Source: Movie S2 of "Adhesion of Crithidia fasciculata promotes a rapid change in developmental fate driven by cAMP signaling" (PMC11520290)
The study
Crithidia fasciculata is a single-celled, flagellated trypanosomatid parasite of mosquitoes with a swimming form and a surface-attached form. The authors use a culture model on artificial surfaces, with live and fixed imaging, proteomics and inhibitors, to study how the parasites attach.

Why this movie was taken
It is part of the basic description of attachment in culture. It is an enlarged, cropped region of the field in Movie S1. The cells appear to be the untreated Cf-C1 strain; no drug or tag is mentioned. Imaging is label-free transmitted light (grey), with no fluorescent marker, in one panel. Conditions were neutral pH, 27°C, non-treated plastic. Methods say log-phase or other swimming cultures were not specified for the movies, but cells were added to wells in BHI medium, left 2 h, then imaged every 1.25 min, apparently at 60×. The printed clock (h:min:s) runs from 0:01:15 to 16:01:15; whether zero is plating or the start of imaging is not stated. Scale bar 10 µm (printed "10µM").

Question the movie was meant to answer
What do individual parasites do when they meet the surface, and how do their position, shape, flagellum and number change over time?

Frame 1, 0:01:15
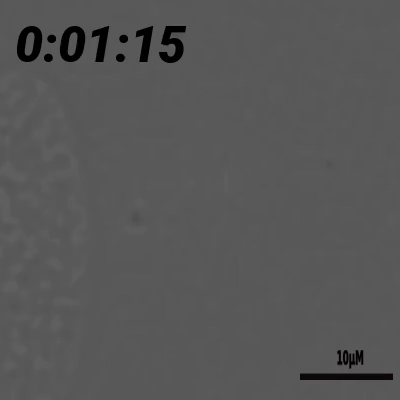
Crithidia fasciculata lives in two forms: a swimmer, pulled along by one flagellum that beats in front of the cell body, and an attached form called a haptomonad. In the mosquito, haptomonads hold onto the hindgut lining. From other work, attachment runs through the flagellum: it shortens, its membrane widens inside and just beyond the flagellar pocket, and a hemidesmosome-like plaque, backed by filaments, anchors it to the surface. Haptomonads can still divide, so one founder can in principle build a rosette of daughters, and some daughters may regrow a long flagellum and swim away. Bare plastic stands in for the gut here, which lets the film ask whether cells accumulate by repeated landing, by division in place, or both, and what happens to the flagellum.

At this moment the surface appears uncolonized. No cell body several micrometres long, and no flagellum, is recognizable. The isolated specks are about a micrometre or less, too small to be whole parasites, and the mottled patch at one edge spans more than 30 µm without cell outlines, so it is probably surface texture or residue. Swimmers may well be in the medium above, out of focus or crossing between exposures taken 1.25 min apart.

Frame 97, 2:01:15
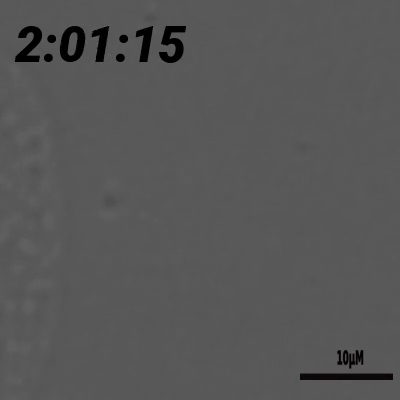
Swimmers visit this surface repeatedly during these two hours, but none stays. The first is already close to the plastic at 0:16:15, and about ten more views hold one or two parasites, some blurred above the surface and some sharp near it. At 1:01:15 one slender cell, about 10 µm long and 3 µm wide, lies in focus; 2.5 minutes earlier and later that spot is empty. No body keeps the same place in two successive views 2.5 minutes apart, so each contact lasted minutes at most and perhaps only seconds. At 1:28:45 a teardrop-shaped visitor shows a flagellum about 6 µm long at its narrow end, confirming that these are swimmers with an unshortened flagellum.

Arrival alone therefore does not guarantee attachment. A lasting hold probably requires the flagellum to stay in contact long enough to remodel and build its adhesive plaque, and none of these visitors left an attached body behind. Whether any of them touched the plastic or merely passed through the focal plane cannot be told.

The specks and mottled patch shifted together by about 3 µm, which is field drift rather than motility and supports reading them as non-cellular.

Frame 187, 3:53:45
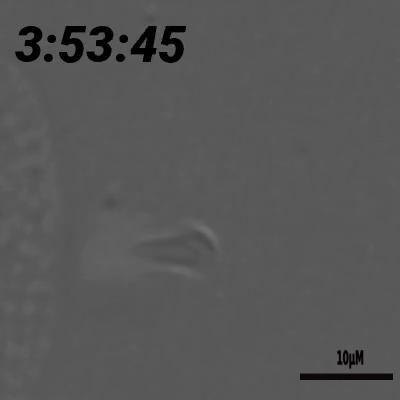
Swimmers keep visiting the surface, and the latest one lingers longer than any before, though nothing yet shows that it has attached. Compact or blurred bodies appear at 2:06:15, 2:08:45, 2:11:15, 2:21:15, 2:58:45 and 3:03:45, each in a different place, and no cell body remains in mid-field at 3:16:15 or 3:36:15. None of these visits produced a lasting hold.

Two parasites are in view by 3:46:15. From 3:48:45 to 3:53:45 a slender cell about 9 µm long and 3 µm wide is seen in three successive views within the same small area, probably one individual. At 3:48:45 a flagellum about 5 µm long is visible at its narrow end, so this end leads. That end moves by several micrometres between views, so the cell is probing or swimming close to the plastic rather than pivoting on a fixed anchor. The haze beyond its tapered end at 3:53:45 is probably a second swimmer well above the focal plane, since a similar haze lies over the mottled patch at 3:51:15. Attachment would require the narrow end to stay put.

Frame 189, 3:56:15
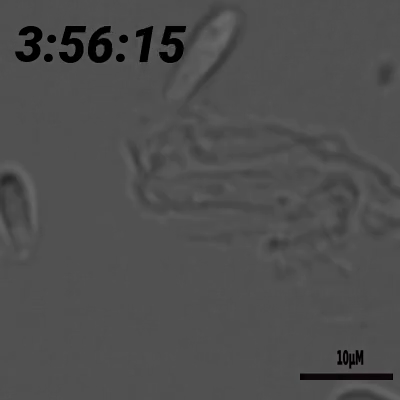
The camera is looking at a different patch of surface here, so the sudden appearance of parasites cannot be read as colonization. In 2.5 minutes the mottled patch vanished, while at least two cells, part of a third and a strand tangle over 25 µm long came into view. In the wider recording of the same field every surface mark is replaced at this moment, but a blurred smudge belonging to the optics stays in place, so the stage has shifted. Division and growth are in any case far too slow. The previous visitor is out of sight because the field has moved, and nothing can be said here about whether it swam off.

The most complete cell is about 11 µm long and 3 µm wide, with its narrower end near the tangle. It could be held there by its flagellum, but no flagellum is resolved and one exposure cannot separate holding from passing. The strands are probably debris; they lack clear cell bodies, though trapped flagella or dead cells are possible. Attachment remains unshown until a cell keeps its place relative to this surface.

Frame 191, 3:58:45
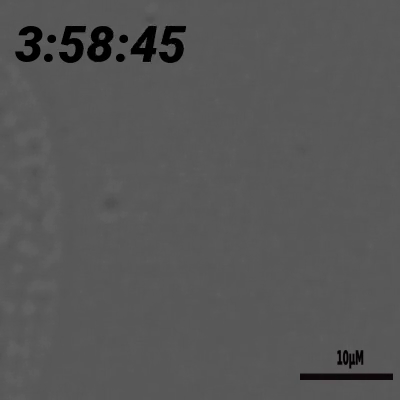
No parasite has attached to this patch of plastic yet. The mottled patch and small specks are back at 3:58:45, so the original surface is in view again, and no cell body is present. The visitor that lingered until 3:53:45 has therefore left within five minutes, presumably by swimming, making it another contact without a lasting hold. Any adhesion its flagellum made was either absent or too weak to keep it there.

The cells and strand tangle seen at 3:56:15 disappeared because the stage returned, as the wider field also reverts completely. Their disappearance therefore cannot be counted as detachment, and those cells say nothing about colonization here.

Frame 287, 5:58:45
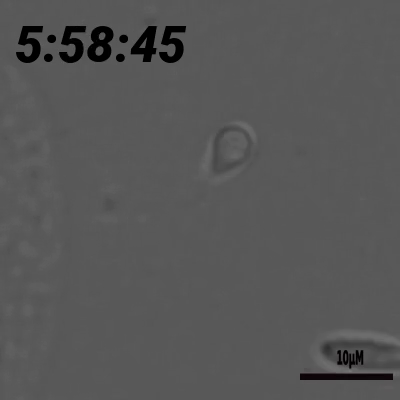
A parasite now takes hold of the plastic, and it does so as one half of a joined pair. Earlier visitors in this interval each leave within about 2.5 minutes, including the partly visible cell of 5:18:45. At 5:41:15 two bodies joined at one side appear, and by 5:43:45 they are linked end to end by a thin bridge, each about 6-7 µm long. This is probably a swimmer finishing division; a free cell at 5:33:45 already had a cleft narrow end. Two swimmers clinging by their flagella would look similar.

From 5:43:45 to 5:48:45 the pair swings round while the place where the bodies meet, and then the tip of one of them, stays within about 0.5 µm of one spot. By 5:51:15 only that body remains. Its partner, whose narrow end bore a flagellum about 9 µm long, has gone, presumably by swimming. Sister cells may thus have split between holding and leaving.

The remaining cell is a teardrop about 6 µm long and 4 µm wide, with a thread of about 6 µm beyond its tapered end at 5:51:15 and 5:53:45. Its hold therefore seems to begin before its flagellum shortens, as in Leishmania, where early adhesion is still reversible (PMC10195081). Fifteen minutes of pivoting suggests attachment but does not yet prove that it lasts. The longer cell at 5:58:45 is a new visitor.

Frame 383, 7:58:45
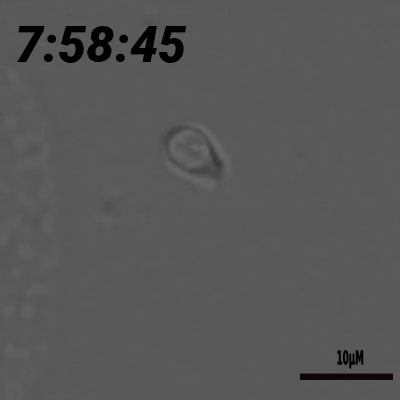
The compact teardrop is now shown to hold onto the plastic, anchored by its tapered end. For two hours its body sweeps around one fixed point: its centre keeps about 2.7 µm from that point, to within 0.5 µm, while the body swings through most of a full turn in total, with several large reversals. A swimmer would not keep such a fixed pivot. The pivot is also where the joined pair turned at 5:43:45, so the anchor probably dates from the first minutes after arrival. Residual flagellar beating or fluid motion could drive the swinging.

The thread beyond the tapered end, probably the flagellum, is about 5 µm long at 6:18:45, about 3 µm at 6:48:45 and about 2 µm at 7:18:45, and is not resolved at 7:58:45. At 6:18:45 it looks split into two faint strands, either two positions in a beat or two flagella. This supports gradual shortening after a hold already exists, as in Leishmania, where adhesion takes 2-9 hours and the flagellum disassembles late (PMC10195081); focus could still exaggerate the loss.

The body widens to about 7 by 5 µm, probably by growth and rounding; no division is seen. The visitor beside it at 6:38:45 is gone by 6:41:15, so nearby arrival still does not ensure attachment.

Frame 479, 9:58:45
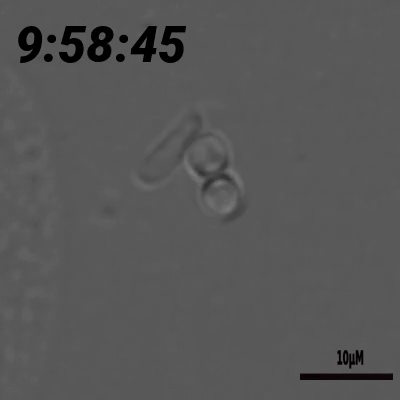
The anchored parasite divides while still on the plastic, giving direct evidence that haptomonads can multiply here without new landings. It changes from a teardrop at 8:18:45 to a nearly round outline by 8:38:45, through real rounding or tilting upright on its anchor. A notch on the side of the old tapered end appears by 8:53:45 and two internal compartments by 8:58:45, probably the cleavage furrow. The opposite edge is indented by 9:08:45, a complete boundary is visible at 9:16:15 and two bodies are clear by 9:18:45, so the furrow probably advances from the flagellar end. The daughters become rounder, about 4-4.5 µm across, and still touch at 9:58:45, so final separation is unproven.

Their midpoint lies within about 1 µm of the mother's old pivot, yet from 9:21:15 the pair turns about it in one direction, by more than a full turn. Both daughters are therefore probably held there by one site that lets them rotate; whether each has an adhesive plaque is not resolved.

A swimmer at 8:38:45 shows a flagellum of about 10 µm reaching to the anchored cell. Swimmers touching the cells at 8:28:45 and, two together, at 9:41:15 are each gone 2.5 minutes later. The slender cell at 9:58:45 is another new arrival, not yet shown to attach.

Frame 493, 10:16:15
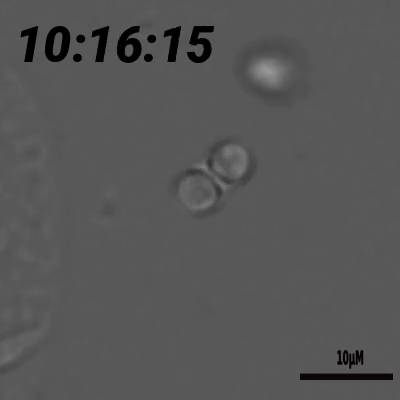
The two daughters stay held at a shared site and swivel around it. Their axis turns steadily in one direction by roughly 110° in 17.5 minutes, while the midpoint between them stays within about 1 µm. That favours one compliant anchor, or two very close together, over widely spaced adhesions, which would resist turning. Weak flagellar beating or fluid motion could drive the rotation, but no flagellum is resolved. The bodies remain rounded and pressed together, so whether cytokinesis is complete is still unclear.

The slender visitor does not stay beside them. By 10:01:15 a swimmer-shaped cell lies on the pair's opposite side, and at 10:06:15 one has its sharper end at the junction and its far end out of focus, probably tilted up from the plastic. These may be the same cell or successive arrivals. None touches the pair from 10:11:15, although other cells pass nearby. Contact with attached cells is therefore not enough to secure a swimmer, and the cluster has gained no member by landing.

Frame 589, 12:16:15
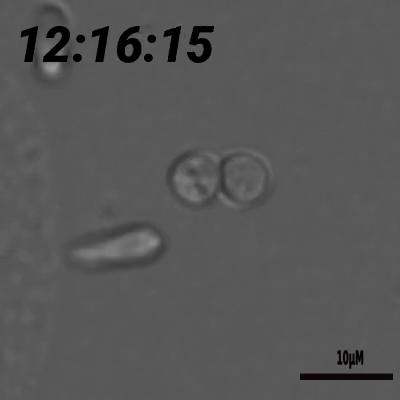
The attached daughters are now mainly growing, and they keep their hold without a second division. Each widens from about 4.5 µm to just over 5 µm, probably as it builds up mass for its next cell cycle, although tilt or focus could account for part of this. By 11:56:15 one daughter has a coarser, patchier interior, still visible at 12:16:15. That could be organelles coming into focus or early division changes, but no furrow is visible.

The pair keeps turning the same way until about 11:26:15. Since 9:21:15 it has made about three full turns with no backward step between views, at roughly 9° per minute. It then reverses through about 215° by 12:03, swings forward by about 120° and stops at 12:13. Throughout, its midpoint stays within about 1 µm of one place. Two fixed adhesions would be wrung by such turning, so the hold must swivel, slip or carry twist at a single small site. A steady one-way torque hints at an internal motor, perhaps a shortened but still beating flagellum; in Leishmania the attached flagellum keeps an axoneme with dynein arms (PMC10195081). Fluid motion is not excluded.

Landing still adds no members. The swimmer alongside at 10:36:15, its flagellum pointing away, and the teardrop touching one daughter with its narrow end at 11:16:15 both leave. The elongated cell now nearby has not yet shown that it holds.

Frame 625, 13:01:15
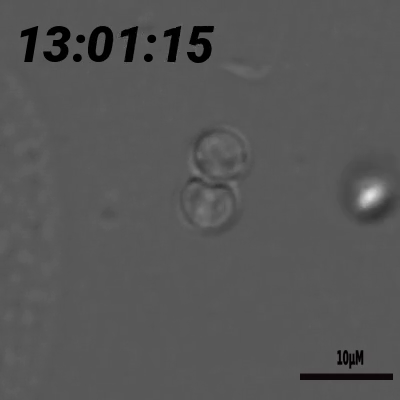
One of the attached daughters now appears to be starting a second division on the plastic, about four hours after the mother's probable furrow. It is the one whose interior coarsened earlier, which favours early division changes over focus alone. Still round at 12:53:45, it is heart-shaped by 13:01:15, with a notch facing its sister and a pale midline. The notch lies on the side toward the shared anchor, probably the flagellar end. That fits other trypanosomatids, where duplicated flagella separate and the furrow cuts from that end backward. Two complete bodies are not yet visible. The sister remains round, so the two are slightly out of step.

The pair turns by about 75°, mostly after 12:31:15, while its midpoint stays within about 1 µm, so the hold survives.

Swimmers touch the daughters with their narrow ends at 12:23:45 and 12:46:15, but each is gone within 7.5 minutes. Any growth of this cluster is still coming from division, not landing.

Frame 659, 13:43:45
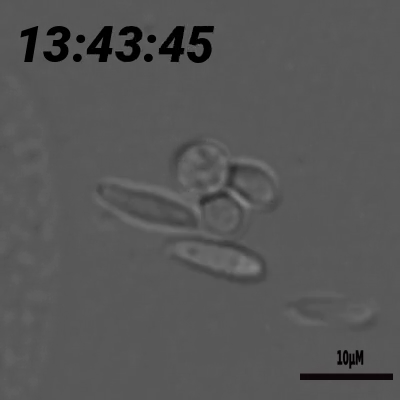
The dividing daughter now forms two bodies, so the attached cluster has grown from two to three by multiplying in place. At 13:08:45 a pale midline crosses it while its outer edge is still smooth. By 13:16:15 two lobes are distinct, and by 13:21:15 a cleft reaches the outer edge. This supports a furrow cutting from the anchored, probably flagellar, end backward. Notch to two bodies takes about 15-20 minutes, much as in the mother. The new cells, each roughly 4.5-5.5 µm across, still share a flattened boundary, so final separation is unproven.

Both splay around the undivided sister, and all three meet at a common centre, an early rosette. Each new cell probably inherited a hold near the old anchor. The sister, over 5.5 µm wide, has developed the coarse interior seen before this division, so it may be next.

Slender swimmers touching the cluster at 13:08:45 and 13:16:15 are gone by 13:21:15. The two beside it at 13:43:45 have not yet shown that they hold.

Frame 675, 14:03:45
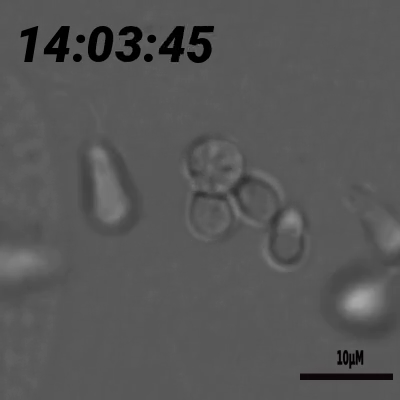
The rosette stays at three members, while one swimmer makes the most persistent contact with it so far and then lets go. From 13:46:15 to 13:53:45 a cell about 10 µm long is seen repeatedly with its narrow end tucked between the round sister and the nearer daughter, its blunt end pointing outward. Free cells nearby carry a thin flagellum at their narrow end, so this one was probably engaged through its flagellum. By 13:56:15 it is gone, which suggests a reversible hold, or simple trapping, that had not matured into a lasting plaque.

The two new daughters splay apart at their outer ends, leaving a wedge between them, so cytokinesis is probably complete or nearly so. The trio turns about 25° and keeps its common centre. The sister, nearly 6 µm wide and still coarse inside, shows no furrow, so its expected division has not visibly begun.

Swimmers now pass frequently. The compact one touching a daughter's outer end at 14:03:45 has not yet shown that it holds.

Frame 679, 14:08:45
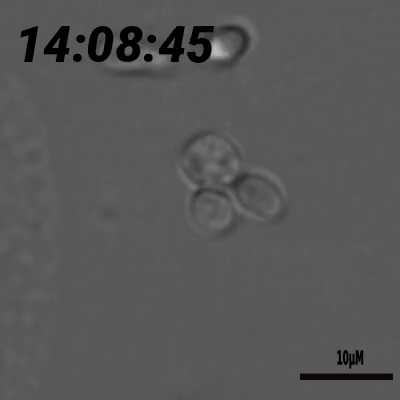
The rosette holds at three members while another swimmer's contact fails to last. The compact cell touching the outer daughter at 14:03:45 has a bright, probably defocused narrow end, so it may be a swimmer tilted up from the plastic. By 14:06:15 a cell about 9-10 µm long lies beside the same daughter, narrow end still toward it. This may be the same cell lying flatter, but the contact point has moved by about 4 µm, so a second visitor or a sliding contact is as likely as a fixed hold. By 14:08:45 it has gone, before any lasting adhesion could be shown.

The three attached cells barely turn and still meet at the same centre, consistent with mature anchors. The undivided sister remains round, about 6 µm wide, and its coarse contents have rearranged into larger patches. This could be preparation for division or organelles shifting through focus; no furrow is visible.

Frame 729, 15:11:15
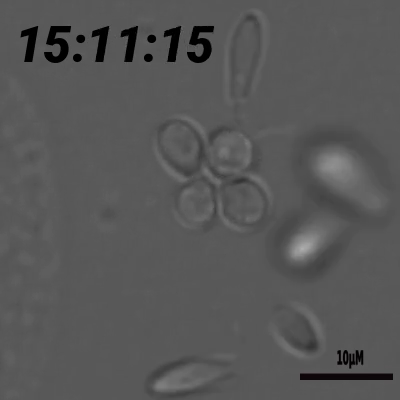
The last undivided member of the rosette divides, taking the anchored cluster from three cells to four and making all of them probable descendants of one founder. The coarse sister has a pale midline by 14:13:45 and a notch facing the anchor by 14:18:45, while its outer edge is still smooth. By 14:31:15 the cleft indents that edge too, and by 14:41:15 four bodies fan out around a common centre. This again supports a furrow advancing from the probable flagellar end. It trails the other daughter's division by over an hour, so sharing an anchor does not synchronize cell cycles.

The four cells then turn as a unit in one direction, by roughly 120° from 14:41:15 to 15:11:15, while their centre stays within about 1.5 µm. The new daughters therefore probably inherited or quickly built holds at the same small, rotatable site.

Free parasites multiply too: one at 14:21:15 is heart-shaped, with a deep cleft at one end, and two at 15:06:15 are linked end to end, much like the pair that brought the founder. A swimmer flanking the rosette at 15:01:15 is no longer there at 15:11:15, when another points its narrow, flagellated end toward it. A faint thread beside one attached cell may be a swimmer's flagellum or that cell's own; attachment by landing remains unproven.

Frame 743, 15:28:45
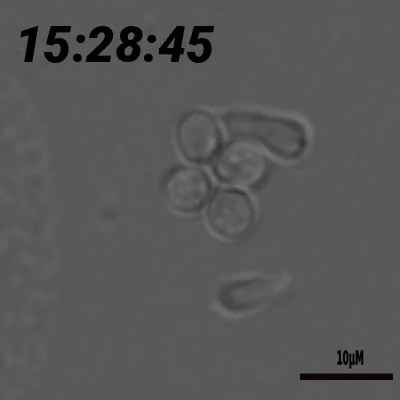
The rosette holds at four members and does not divide again, while swimmers keep testing it without joining. The four bodies turn together by almost 30°, mostly before 15:21:15, yet their common centre stays within about 1 µm. All four newly divided cells are therefore probably held near one compliant site. One or two look slightly wider, which may be growth between divisions, but tilt could do the same. No furrow is visible.

The thread beside one member is gone by 15:13:45, so it was probably a passing swimmer's flagellum, though focus could hide an attached cell's own.

At 15:16:15 a swimmer presses its narrow, probably flagellar, end against one member; it has left by 15:21:15. By 15:28:45 another, about 10 µm long, lies bent over a rounded member with its narrow end tucked between two cells. Its curve shows a flexible cell body, perhaps pushed forward by a beating flagellum, but this single view cannot show adhesion.

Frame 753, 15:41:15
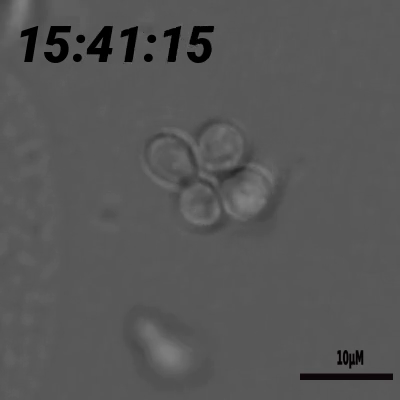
The rosette keeps its four members and swivels as a unit, which further supports closely spaced, flexible anchors at its centre. All four bodies turn together by about 45° in 12.5 minutes, steadily and in one direction, while their common centre moves less than 1 µm. Flagellar beating, fluid motion or bumping swimmers could supply the torque. One member now clearly tapers toward the centre, ending in a small dark spot. That is probably its flagellar end near the anchor, though no plaque is resolved.

The bent swimmer has left by 15:31:15, so its close fit was not a lasting hold. Another then touches a member with one end, and a third lies alongside the rosette at 15:36:15; neither is there at the next view.

At 15:41:15 one member looks brighter and blurred, with a shadow and faint streak beyond it. A swimmer is probably crossing over it, although the cell could be tilting off the plastic. No furrow is visible.

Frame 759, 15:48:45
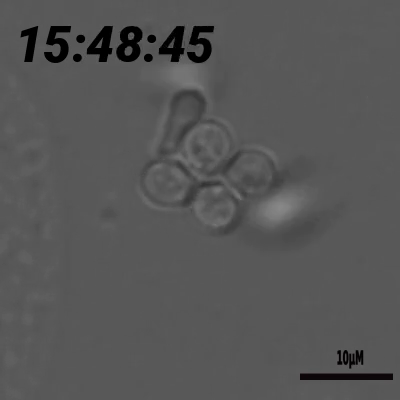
The rosette keeps its four members and its hold while swimmers crowd around it. The member that looked bright and blurred is sharply outlined again by 15:43:45 and stays in place. This supports a swimmer having crossed over it, rather than a cell peeling off. All four bodies turn together by another 25-30°, yet their common centre moves well under 1 µm, as expected for closely spaced, flexible anchors.

Two swimmers touch the cluster at 15:43:45. By 15:46:15 a compact visitor, about 7 µm long, has its narrow end against one member; at 15:48:45 a similar cell has its narrow end in the cleft between two. If it is the same parasite, its contact point shifted by roughly 4 µm, which suggests probing or sliding rather than a fixed plaque. A nearby free swimmer shows its flagellum at the narrow end, so these contacts are probably flagellum-first.

One member's interior looks patchier, perhaps an early division change or a focus effect; no furrow is visible.

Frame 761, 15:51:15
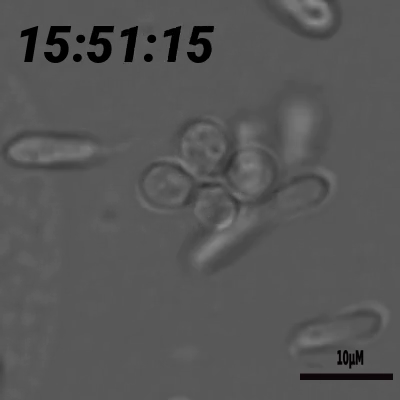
The rosette keeps its four members and its grip, while a burst of swimmers arrives around it. At least six free cells are now in view, up from about two. In 2.5 minutes that can only be swimming or drift, not division, and it probably reflects a denser swimming population after many hours of growth, plus chance. The visitor wedged in the cleft at 15:48:45 has gone, so its fit there was another brief contact.

One free swimmer, about 10 µm long, points a thin flagellum from its narrow end toward the rosette, again showing which end leads. Two more lie against the opposite side, one sharp and one blurred, so they sit at different heights; neither has yet shown that it holds. A blurred streak over one member is probably a swimmer crossing it.

The four bodies barely turn, so the crowding does not dislodge them. The patchy member now shows distinct dark spots, probably organelles, but no furrow.

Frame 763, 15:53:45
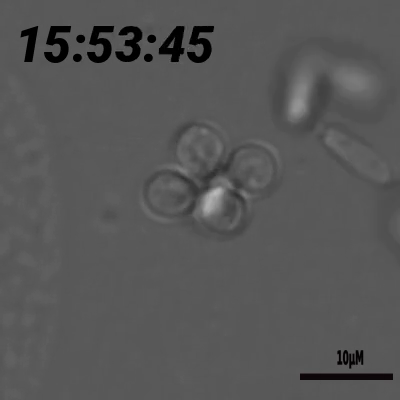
The rosette keeps its four members while the swimmers around it turn over almost completely. The two lying against it at 15:51:15 are gone, so neither contact lasted, and the free cell that pointed its flagellum toward the cluster has left too. Other swimmers now lie nearby, one about 9 µm long and sharp near the plastic, two blurred above it. They may be the same parasites moved or new ones.

The attached cells turn together by only about 10°, and their common centre moves less than 0.5 µm, so the anchors survive the traffic. The member that carried a blurred streak is clear again, which supports a swimmer having crossed over it. A bright wedge now covers part of another member, with a small pale knob beside it near the common centre. This is probably a swimmer tilted steeply over the rosette, though that member could itself be tilting.

The patchy member's dark spots have softened and no furrow is visible, so they probably reflected organelles or focus rather than imminent division.

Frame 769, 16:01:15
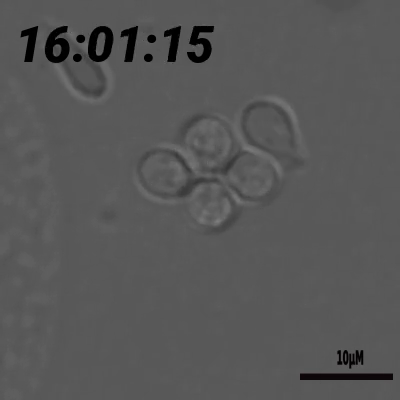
The rosette ends the movie with four members, still anchored and not dividing, and every lasting addition seen here came from one founder dividing in place. The bright wedge over one member is gone by 15:56:15 and that cell has not moved, confirming that a swimmer was crossing it. The four bodies turn together by about 20°, mostly in the last 2.5 minutes, yet their centre shifts less than 1 µm. Several swimmers crowd in at 15:58:45, one touching a member with its blunt end, and may have nudged the turn. At least one attached cell still tapers toward the centre, probably its flagellar end.

By 16:01:15 those swimmers have left or moved. A teardrop about 7 by 5 µm now lies alongside two members, its pointed end beside the rosette rather than toward the shared anchor. It resembles the founder soon after landing and could be an early attacher, but a broad swimmer in passing fits equally well, and the movie ends before its hold can be tested.

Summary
Crithidia fasciculata swims with one flagellum. In other work, its attached haptomonad form shortens that flagellum and builds an adhesive plaque on it. Here swimmers visit the bare plastic from 0:16:15, but none stays until a joined pair, probably a swimmer finishing division, arrives at 5:41:15. By 5:43:45 the pair pivots on one spot; by 5:51:15 one partner has gone and the other, a teardrop, remains as the founder. Its tapered, probably flagellar, end holds that spot while the body swings around it and its flagellum appears to shorten. The founder rounds up by about 8:38:45, shows a probable furrow at 8:53:45 to 8:58:45 and forms two bodies by 9:18:45. These daughters grow on the same site while rotating about it. One notches by 13:01:15, making three bodies by 13:21:15; its sister notches by 14:18:45, making four by 14:41:15. The four-cell rosette keeps turning around its centre without dividing again through 16:01:15. Swimmers become much more frequent and often touch it, but none demonstrably joins. All lasting growth of this cluster therefore came from division, probably because daughters inherited or quickly built holds near the founder's anchor.

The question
Partly answered. Position and number are clear: most swimmers leave within minutes, one founder stays (from 5:43:45 as half of a pair, alone from 5:51:15), and division in place gives two, three and four cells (9:18:45, 13:21:15, 14:41:15). Shape is fairly clear: slender swimmers are about 10 µm long, the founder is a 6-7 µm teardrop, and its descendants are rounded, though tilt affects these outlines. The founder's flagellum is visible as a thread of about 6 µm at 5:51:15, 5 µm at 6:18:45, 3 µm at 6:48:45 and 2 µm at 7:18:45, and is not resolved at 7:58:45. That fits shortening after the hold begins, the order described for Leishmania (PMC10195081), but focus could exaggerate it and no plaque is resolved. This is one founder, although another rosette in the wider recording also grows from a single attached cell. Attachment by a later swimmer is unproven, including the teardrop at 16:01:15, and no member leaves the cluster after 5:51:15.

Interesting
1. Sister cells may take different fates and divide out of step. The founder stayed while its joined partner left by 5:51:15, and its two daughters notch over an hour apart, about 4 and 5.3 hours after their mother. Published rosette divisions average 3 h 48 min, with a spread of 34 min (PMC6687205). Unequal inheritance, perhaps of old and new flagella, could explain both. The lag and the departure are clear, but the partner may not have been a sister and the cause is a guess. Track many pairs with a tag marking the old flagellum.

2. The cluster rotates persistently. From 9:21:15 to 11:26:15 the two-cell stage makes about three turns in one direction, then partly reverses, while its centre stays within about 1 µm; the four-cell rosette also turns by over 100° one way before reversing. A small site that can swivel, driven by a short beating flagellum, would fit, but so would outside flow. I am confident of the rotation, not its mechanism. Fast imaging with plaque and axoneme markers, with swimmers and flow removed, could decide.

3. Touching the plastic or rosette rarely leads to staying. One swimmer kept its narrow end tucked in from 13:46:15 to 13:53:45, then left. The only success arrived as a joined pair, so perhaps cells at or just after division are the most competent to attach. Failure of most contacts is fairly sure; competence is speculative, resting on one case. Compare attachment per contact in cell-cycle-sorted swimmers, using fast imaging to follow each contact.

